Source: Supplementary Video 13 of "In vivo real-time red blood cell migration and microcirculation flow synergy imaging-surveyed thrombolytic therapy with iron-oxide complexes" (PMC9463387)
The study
The authors make clots in a leg vessel of living, isoflurane-anaesthetised ICR mice with ferric chloride-soaked filter paper, then inject urokinase, or urokinase carried on iron-oxide nanoparticles (IPN@UK), into the tail vein. They follow the vessels with capillary microscopy (CM) and laser speckle imaging for up to 12 h.

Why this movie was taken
It is the first recording of the IPN@UK group, taken by CM after removal of the epidermis; it appears to be the starting reference, before ferric chloride and drug, though the caption does not say so outright. CM is label-free: 420 nm LED light and crossed polarizers give a grey image in which red blood cells absorb light and look dark. Single panel. The camera ran at 60 frames per second (1/60 s per frame); the playback rate of this file is not stated. No clock or scale bar is printed and no structure is labelled. Optical magnification is 11x, but the file may have been resized.

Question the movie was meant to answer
Is any movement of red blood cells visible in this field, and if so where, in what direction and how steadily?

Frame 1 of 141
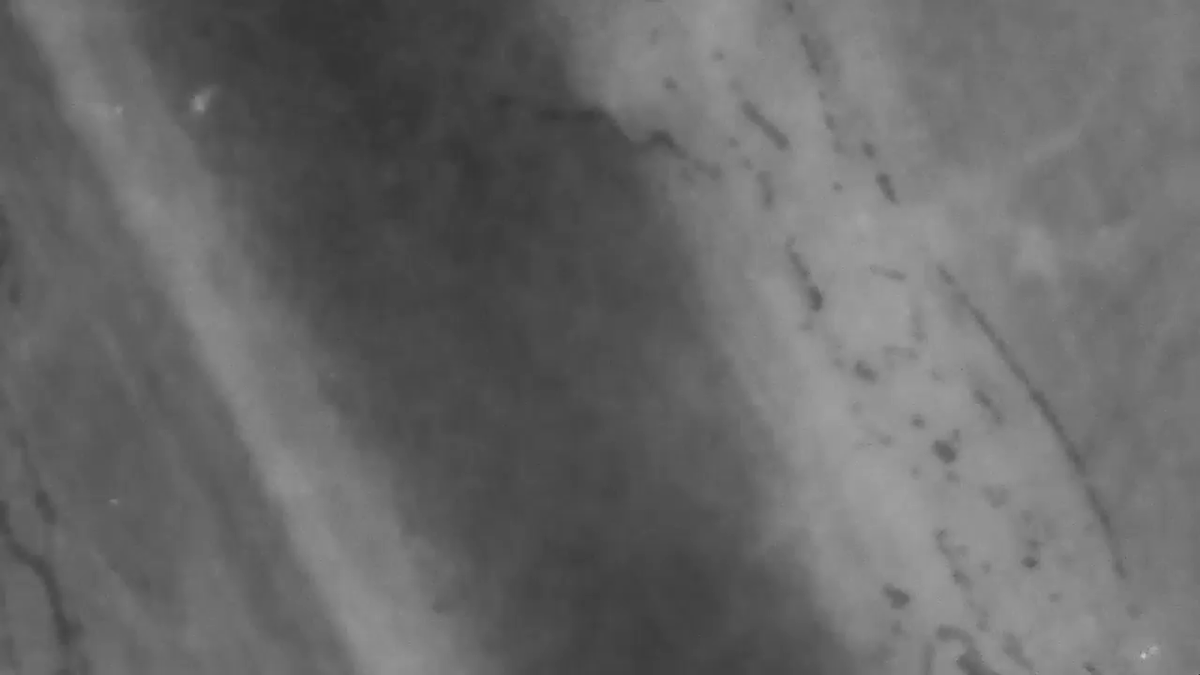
A wide blood vessel in the mouse's leg crosses the field, its lumen packed with red blood cells whose haemoglobin absorbs 420 nm light strongly, so the column reads as a broad dark band. Its width and soft margins suggest a vein, though the frame alone cannot exclude an artery. The paler strips alongside are probably vessel wall and perivascular connective tissue, or a companion structure such as a nerve. One strip carries short dark segments and dots, probably red cells in parts of capillaries. ICR mice are albino, so pigment cells are unlikely, but small spots of leaked blood remain possible. Finer vessels run nearby, including a long thin one beyond that strip and a twisting one that reaches the large vessel's edge.

Normally the heart's pressure drives red cells through this network, fast in large vessels and often in single file with plasma gaps in capillaries. Ferric chloride damages endothelium and provokes a clot; urokinase then converts plasminogen to plasmin, which cuts fibrin. This recording probably sets the flow baseline.

The large lumen looks filled, with only mild shading and no distinct plug. A still cannot separate flowing from standing blood: crowded cells look uniform either way. The broken capillary columns offer the clearest places to detect displacement.

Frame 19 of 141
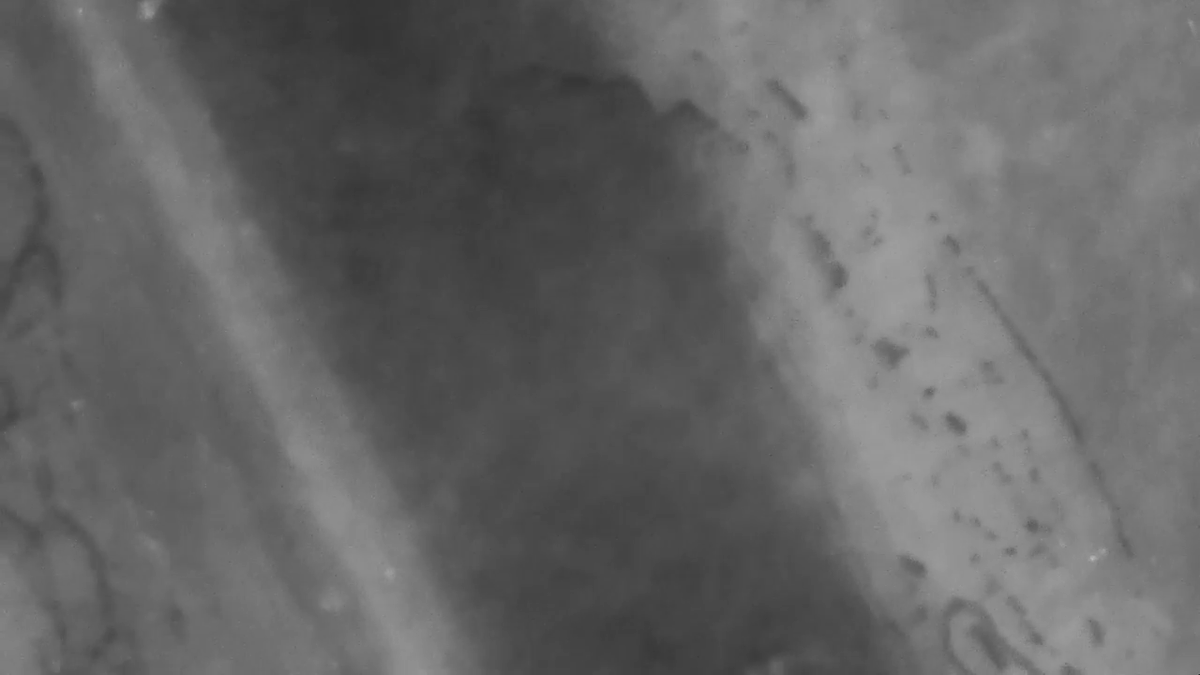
Red cells are flowing onward through one winding capillary in the strip beside the large vessel, and within this interval that flow slows sharply. Cells descend a limb, round a U-shaped bend and run up the far limb. Farther on, a train skirts the side of a round pale patch, possibly a fat cell, crosses over it and turns away at a sharp corner. Up to about frame 11 cells go from the top of the near limb to the bend in some seven frames (about 0.1 s). By now single dots can be followed, moving at roughly a quarter of that pace, with plasma between them. Because every capillary train slows while the tissue keeps drifting, this is a change in flow, perhaps a brief fall in local driving pressure.

A stouter oblique column beside this path creeps the other way, toward the hairpin capillary, before breaking up. It is probably slow flow in an overlapping capillary. Larger spots keep their places, which fits stalled cells, leaks or capillaries seen end-on.

The tissue also drifts and deforms slightly, probably from breathing or limb movement, which is not flow. The crowded large lumen shows no separable red cell movement, which does not mean stasis.

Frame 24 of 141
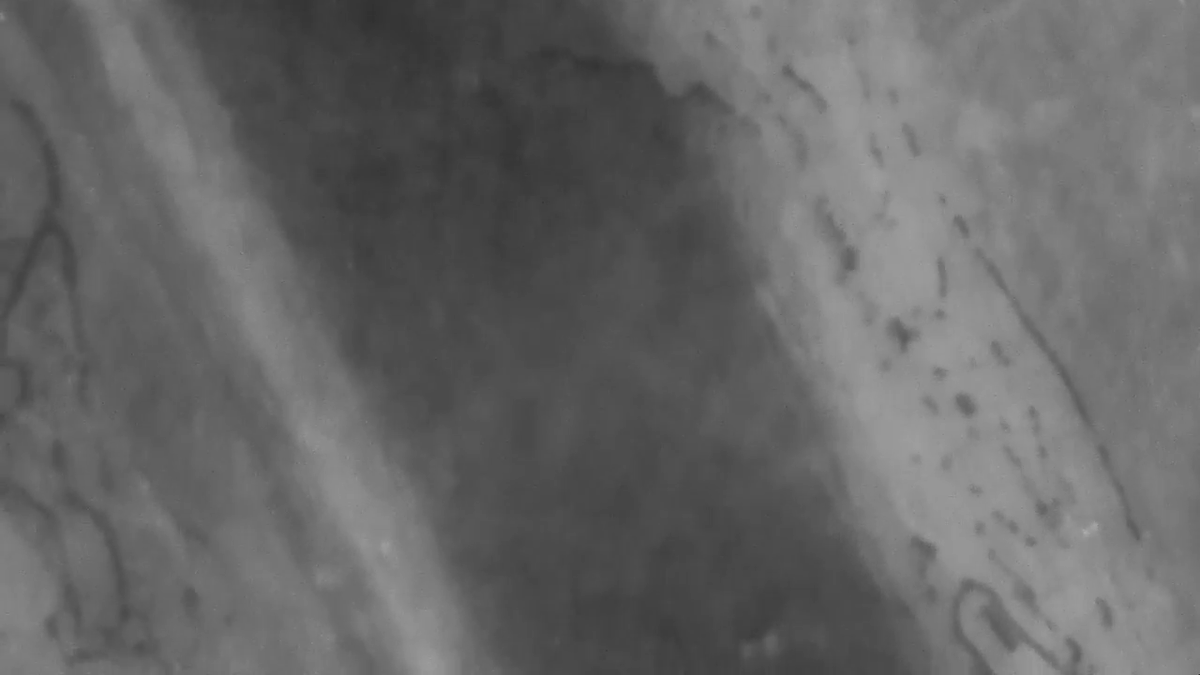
Red cells are still creeping through the winding capillary at the low speed reached a moment ago. A short row of dots, probably single cells or small groups, keeps its order as it moves down the near limb into the U-shaped bend. Measured against the lasting spots nearby, the row gains only about one dot width over five frames, roughly a quarter of the earlier pace. Cells in the far limb and beside the round pale patch hardly move at all. The slowing is therefore shared along this capillary. Because the spots around it keep their places, tissue drift cannot explain the remaining advance, which keeps the same direction as before.

Close by, broken rows lengthen into more continuous trains, as expected when cell spacing in a capillary changes. A dark spot at the bend's far end stays put, which fits a stalled cell, a leak or a vessel seen end-on.

Beyond the opposite wall, the branching capillaries become clearer as the tissue shifts; this is probably better focus rather than new filling. Blood in the large lumen shows no trackable displacement, so its flow remains unresolved.

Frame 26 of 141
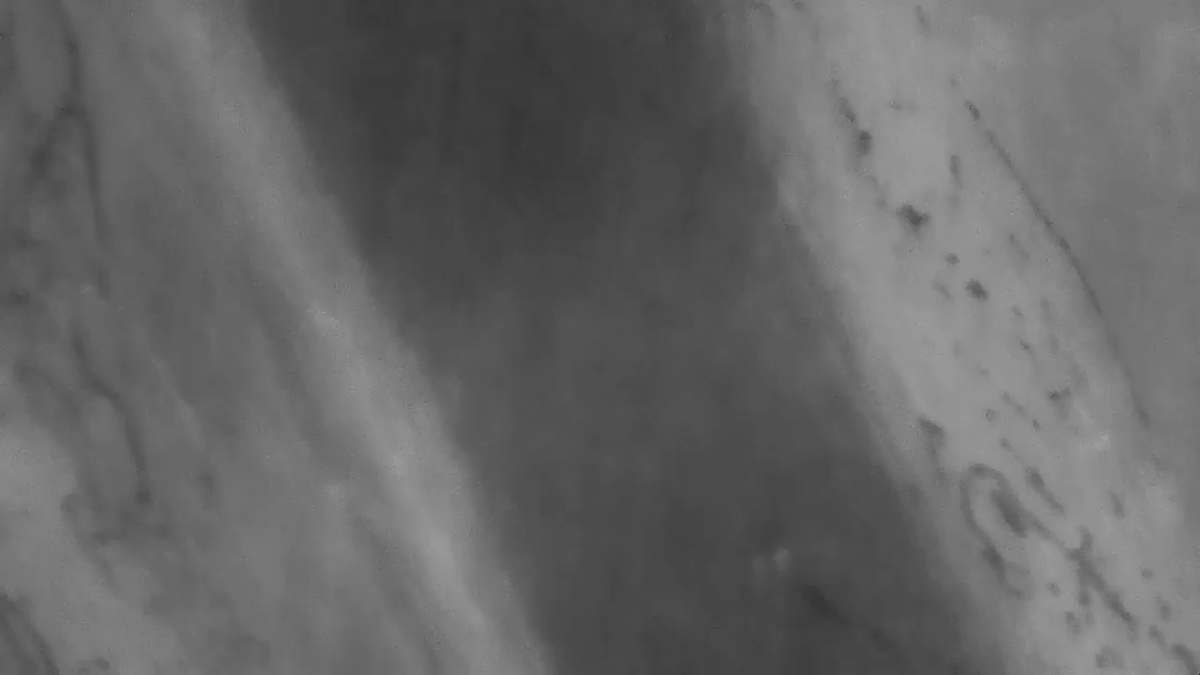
The whole piece of leg tissue has jerked, mostly along the long axis of the large vessel with a smaller shift across it, most likely because of a breath or a muscle twitch under light anaesthesia, though handling of the stage is also possible. The large vessel, the hairpin capillary, the lasting spots and the branching capillaries beyond the opposite wall all move together by a similar distance, which is tissue motion, not blood flow. The fine structures smear during the jerk and then sharpen again.

Relative to the lasting spots, the red cells entering the U-shaped bend have not advanced measurably. Two frames are too few to call them stalled, but they had already slowed before the jerk, so the jerk itself did not start the slowing. A few small dots and a thin thread between short trains fade while the larger spots persist. That could be cells passing, but residual blur could also hide them.

The fine dark line now crossing the large lumen came in with the shift, so it is not a new clot. Flow in that lumen remains unresolved.

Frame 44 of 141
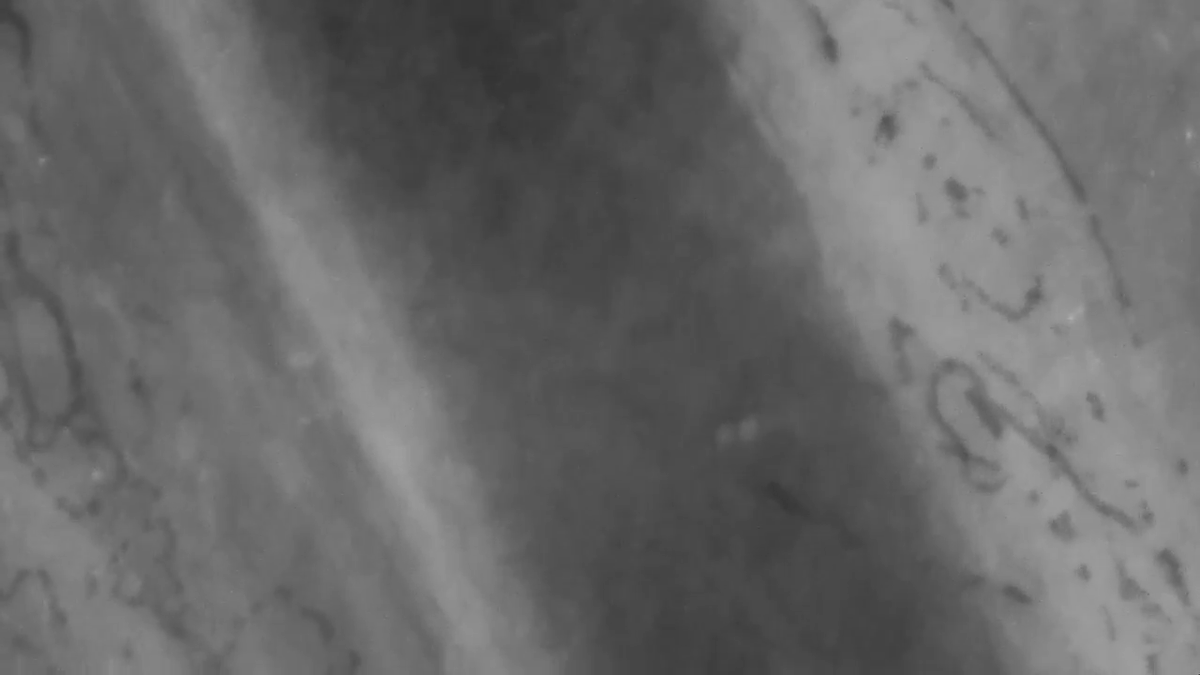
Red cells speed up again in the winding capillary, and its supply route is now clear. They come up a thread from beside the hairpin's long limb, turn at a sharp apex, descend the near limb, round the U-shaped bend and climb the far limb. From about frame 34 a column climbs that thread, reaches the apex by 38 to 39 and feeds into the near limb while the thread behind it empties. By now it lines the bend as a continuous train. The thread is therefore the upstream limb of the same path.

Cells ahead pass a lasting dark spot at the bend's far end and leave up the far limb. That spot and its neighbours keep their places, so the continuing tissue drift cannot explain the advance. Speed rises from about the pace of the pause to some five times that by frames 35 to 41. The recovery is too quick for growth or remodelling of a vessel; return of driving pressure after the jerk, or release of a brief compression, would explain it.

The hairpin itself stays full, so passage through it is unreadable. The dark line over the large lumen moves with the tissue and breaks up, so it is probably an overlying capillary. The large vessel's flow remains unresolved.

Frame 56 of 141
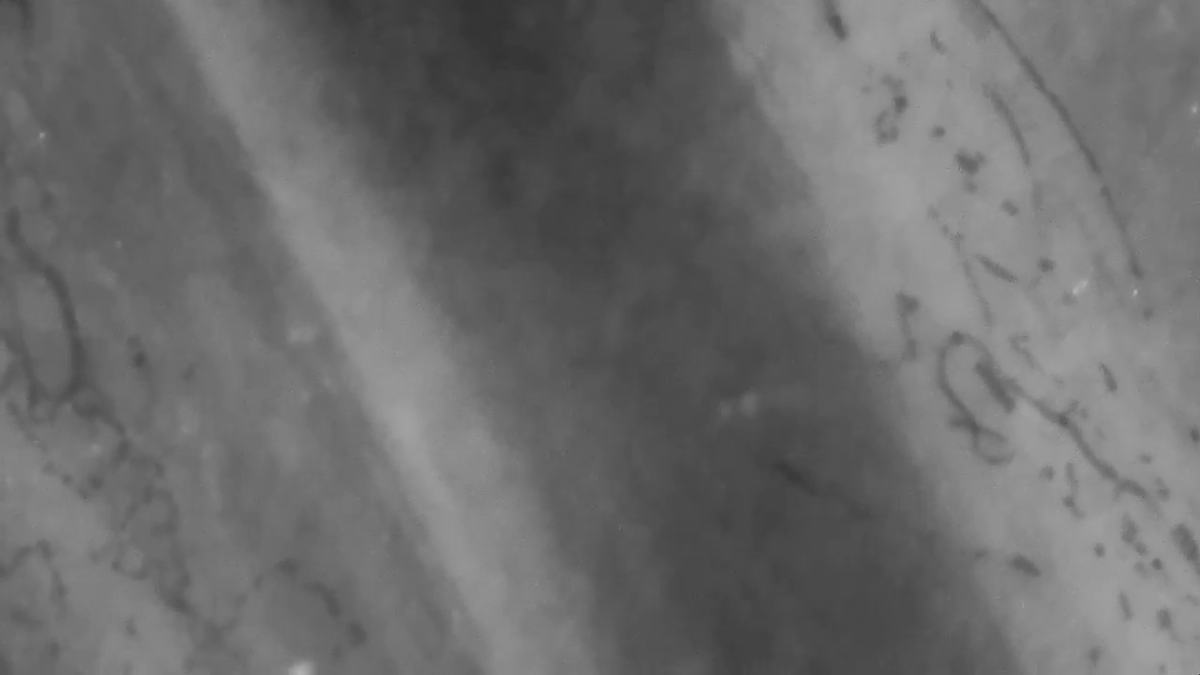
Red cells continue through the curved capillary: the column that was filling the bend climbs the limb beyond it, and by now lies as a slender arc well past the bend, farther from the hairpin. It advances in the same direction throughout, much farther than the neighbouring spots and hairpin shift with the tissue. It takes over a stretch where an earlier column lay, while the bend behind it largely empties and then holds only a short new segment. Successive trains with plasma gaps are thus using one path, onward but unevenly filled. This strengthens the earlier direction.

One compact lasting spot farther along the strip opens into a dotted loop, and some nearer the hairpin change outline. I would now read these as red cells in small capillary bends, probably not leaked blood.

The pale margin at the large vessel's opposite wall broadens into the lumen. This could be slight compression or tilt with tissue movement; it is not evidence of flow, which remains unresolved there.

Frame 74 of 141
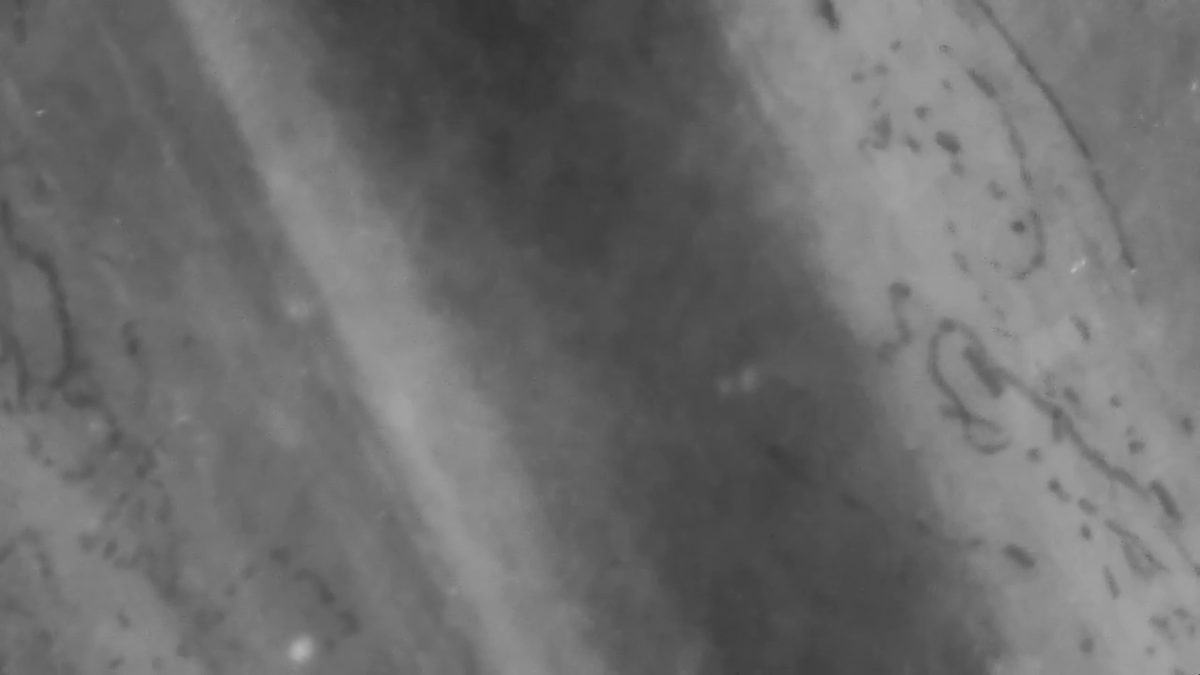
Red cells keep passing through the winding capillary in separate columns. The bend fills by frame 62. A second column then descends the limb nearer the large vessel, rounds the bend and now lies mainly in the far limb, leaving only scattered dots behind. Each column first climbs the hairpin-side thread and turns at the apex, so the thread empties into the bend. The bend keeps its distance from the hairpin throughout, so this is flow, steady in direction and fairly steady in speed but uneven in supply.

Other cells along the same thread creep the opposite way, past the apex and toward the hairpin's long limb, at about a third of that speed. Opposite directions cannot come from one sliding tissue layer, so a second, slower capillary probably overlaps the thread.

The dark spot at the bend's far end, still until about frame 62, now slips from beside the bend into its mouth. Short segments farther along the strip start to creep the same way, while the spots on either side of them stay put. Slow single-file cells in another capillary explain this better than tissue sliding.

The hairpin stays full, and flow in the large lumen remains unresolved.

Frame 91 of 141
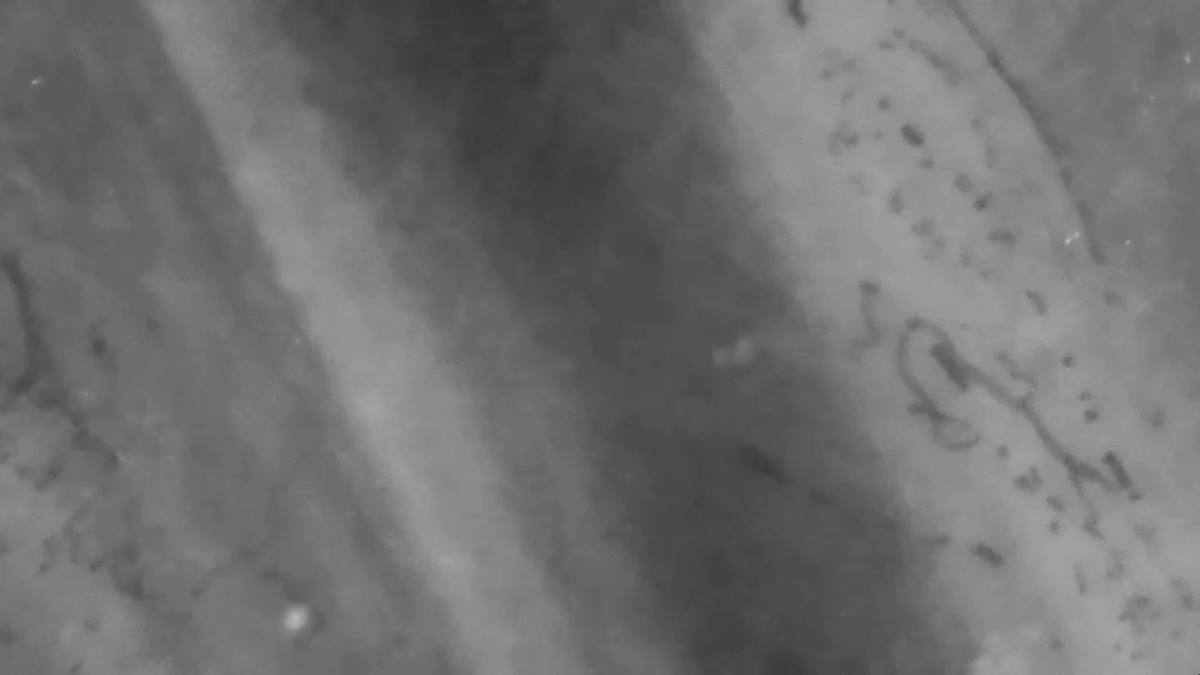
Red cells still pass through the winding capillary one column at a time, away from the hairpin and at a nearly constant speed. The column in the bend moves wholly into the far limb by frame 77 and climbs it by 83, while sparser cells follow down the near limb and fill part of the bend. These pass into the far limb by 85 as a shorter, looser train. The thread on the hairpin side fills again around 83 to 88. Its cells reach the apex and, by 88 to 90, occupy both the thread and the near limb as a narrow V. Supply is therefore arriving in bunches. By now only indistinct fragments lie around the bend, but a tissue shift blurs this view, so it does not show that the capillary has emptied.

The dark spot that left the bend creeps on, closing on a neighbour that barely moves relative to the hairpin. Segments farther along the strip advance in the same direction between other spots that stay still. That favours slow flow in a separate capillary over sliding of a tissue layer.

The hairpin remains full, and the large lumen shows no trackable cells, so flow in both stays unresolved.

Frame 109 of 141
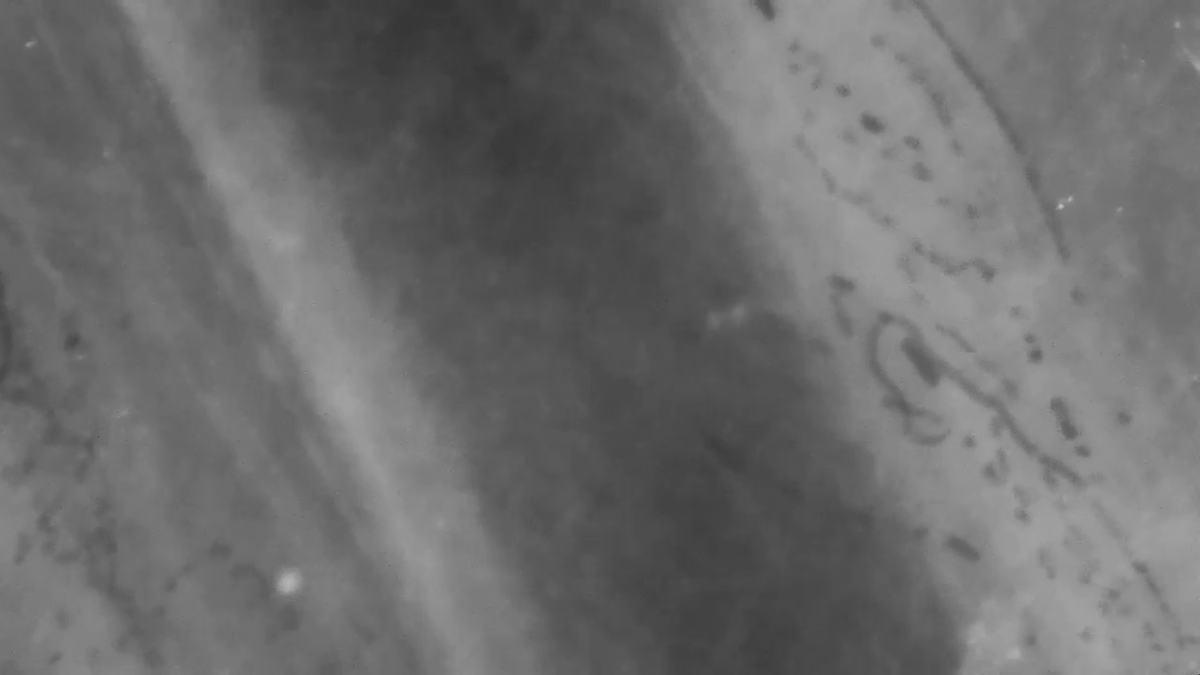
Red cells move slowly in single file through a capillary beside the hairpin's long limb. A stout segment, the dots ahead of it and the dot behind keep their order and most of their spacing while creeping together toward the U-shaped bend. The row gains nearly a hairpin's width in 18 frames, about a sixth of the speed in the winding capillary, while the lone spot on its outer side and others on its inner side barely move relative to the hairpin. A narrow sliding layer between fixed neighbours is hard to exclude, but slow flow is much more likely. Another cell of this row now touches the bend's far end, which makes the bend look wavy; whether the two capillaries join there or only cross cannot be told.

In the winding capillary, columns climb the thread, turn at the apex and round the bend at about 93 to 98 and again from 104. By now one lines the near limb and bend. Flow is briskest near 96 to 100 and has slowed by about a third, so its speed varies as well as its supply.

The large lumen's pale margin narrows again, which fits reversible tilt or compression rather than clot. Its flow remains unresolved.

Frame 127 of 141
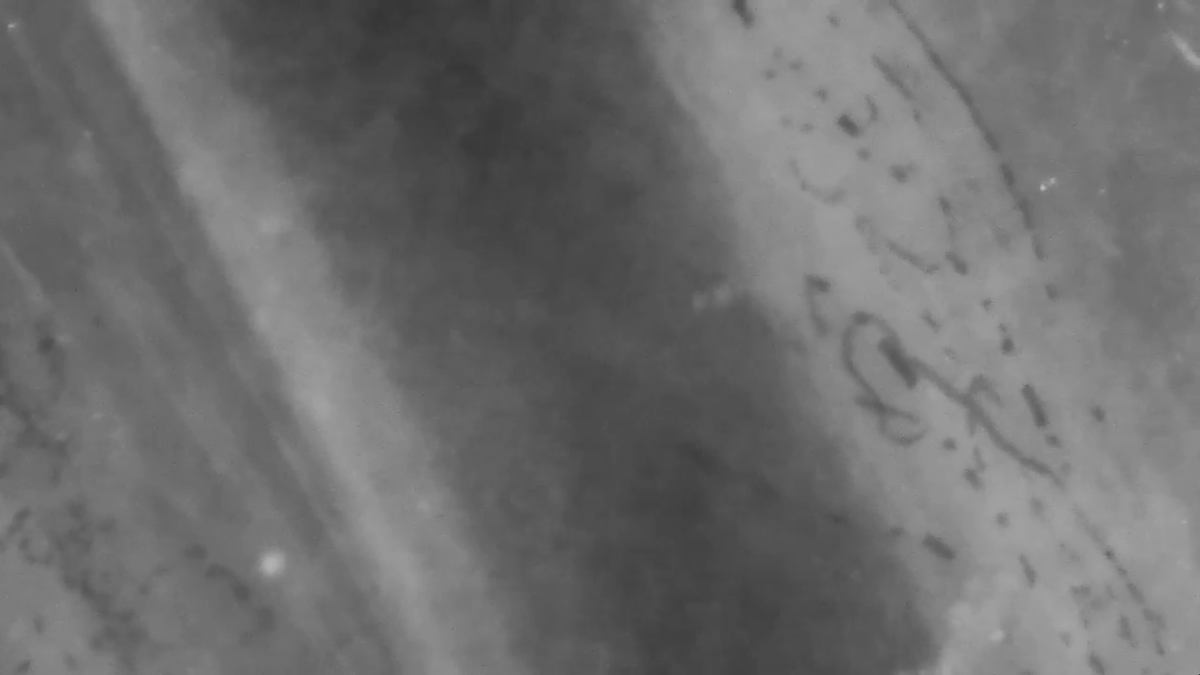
Red cells travel the whole winding path in turn: up the hairpin-side thread, round the apex, down the near limb and into the bend. The column that lay in the bend turns into the far limb by frame 112 and climbs it to 124. Meanwhile the next column climbs the thread from about 111, reaches the apex by 118 to 119 and leaves the bend almost empty until it descends the near limb. By now it lines the bend and the thread has largely emptied. The alternation between thread and bend is therefore one train moving from upstream to downstream, with no sign of cells choosing between two branches. Speed in this path rises from about frame 118 and peaks near 121 to 125.

A darker clump creeps down beside the thread the other way, toward the hairpin's long limb, which fits the slow overlapping capillary suspected earlier.

The stout segment and its trailing dot stop almost completely from about 109 to 121, then creep a little farther toward the bend relative to the lone outer spot. Slow single-file flow can thus pause while a neighbour keeps running. The hairpin stays full and the large lumen shows no trackable cells, so flow in both remains unresolved.

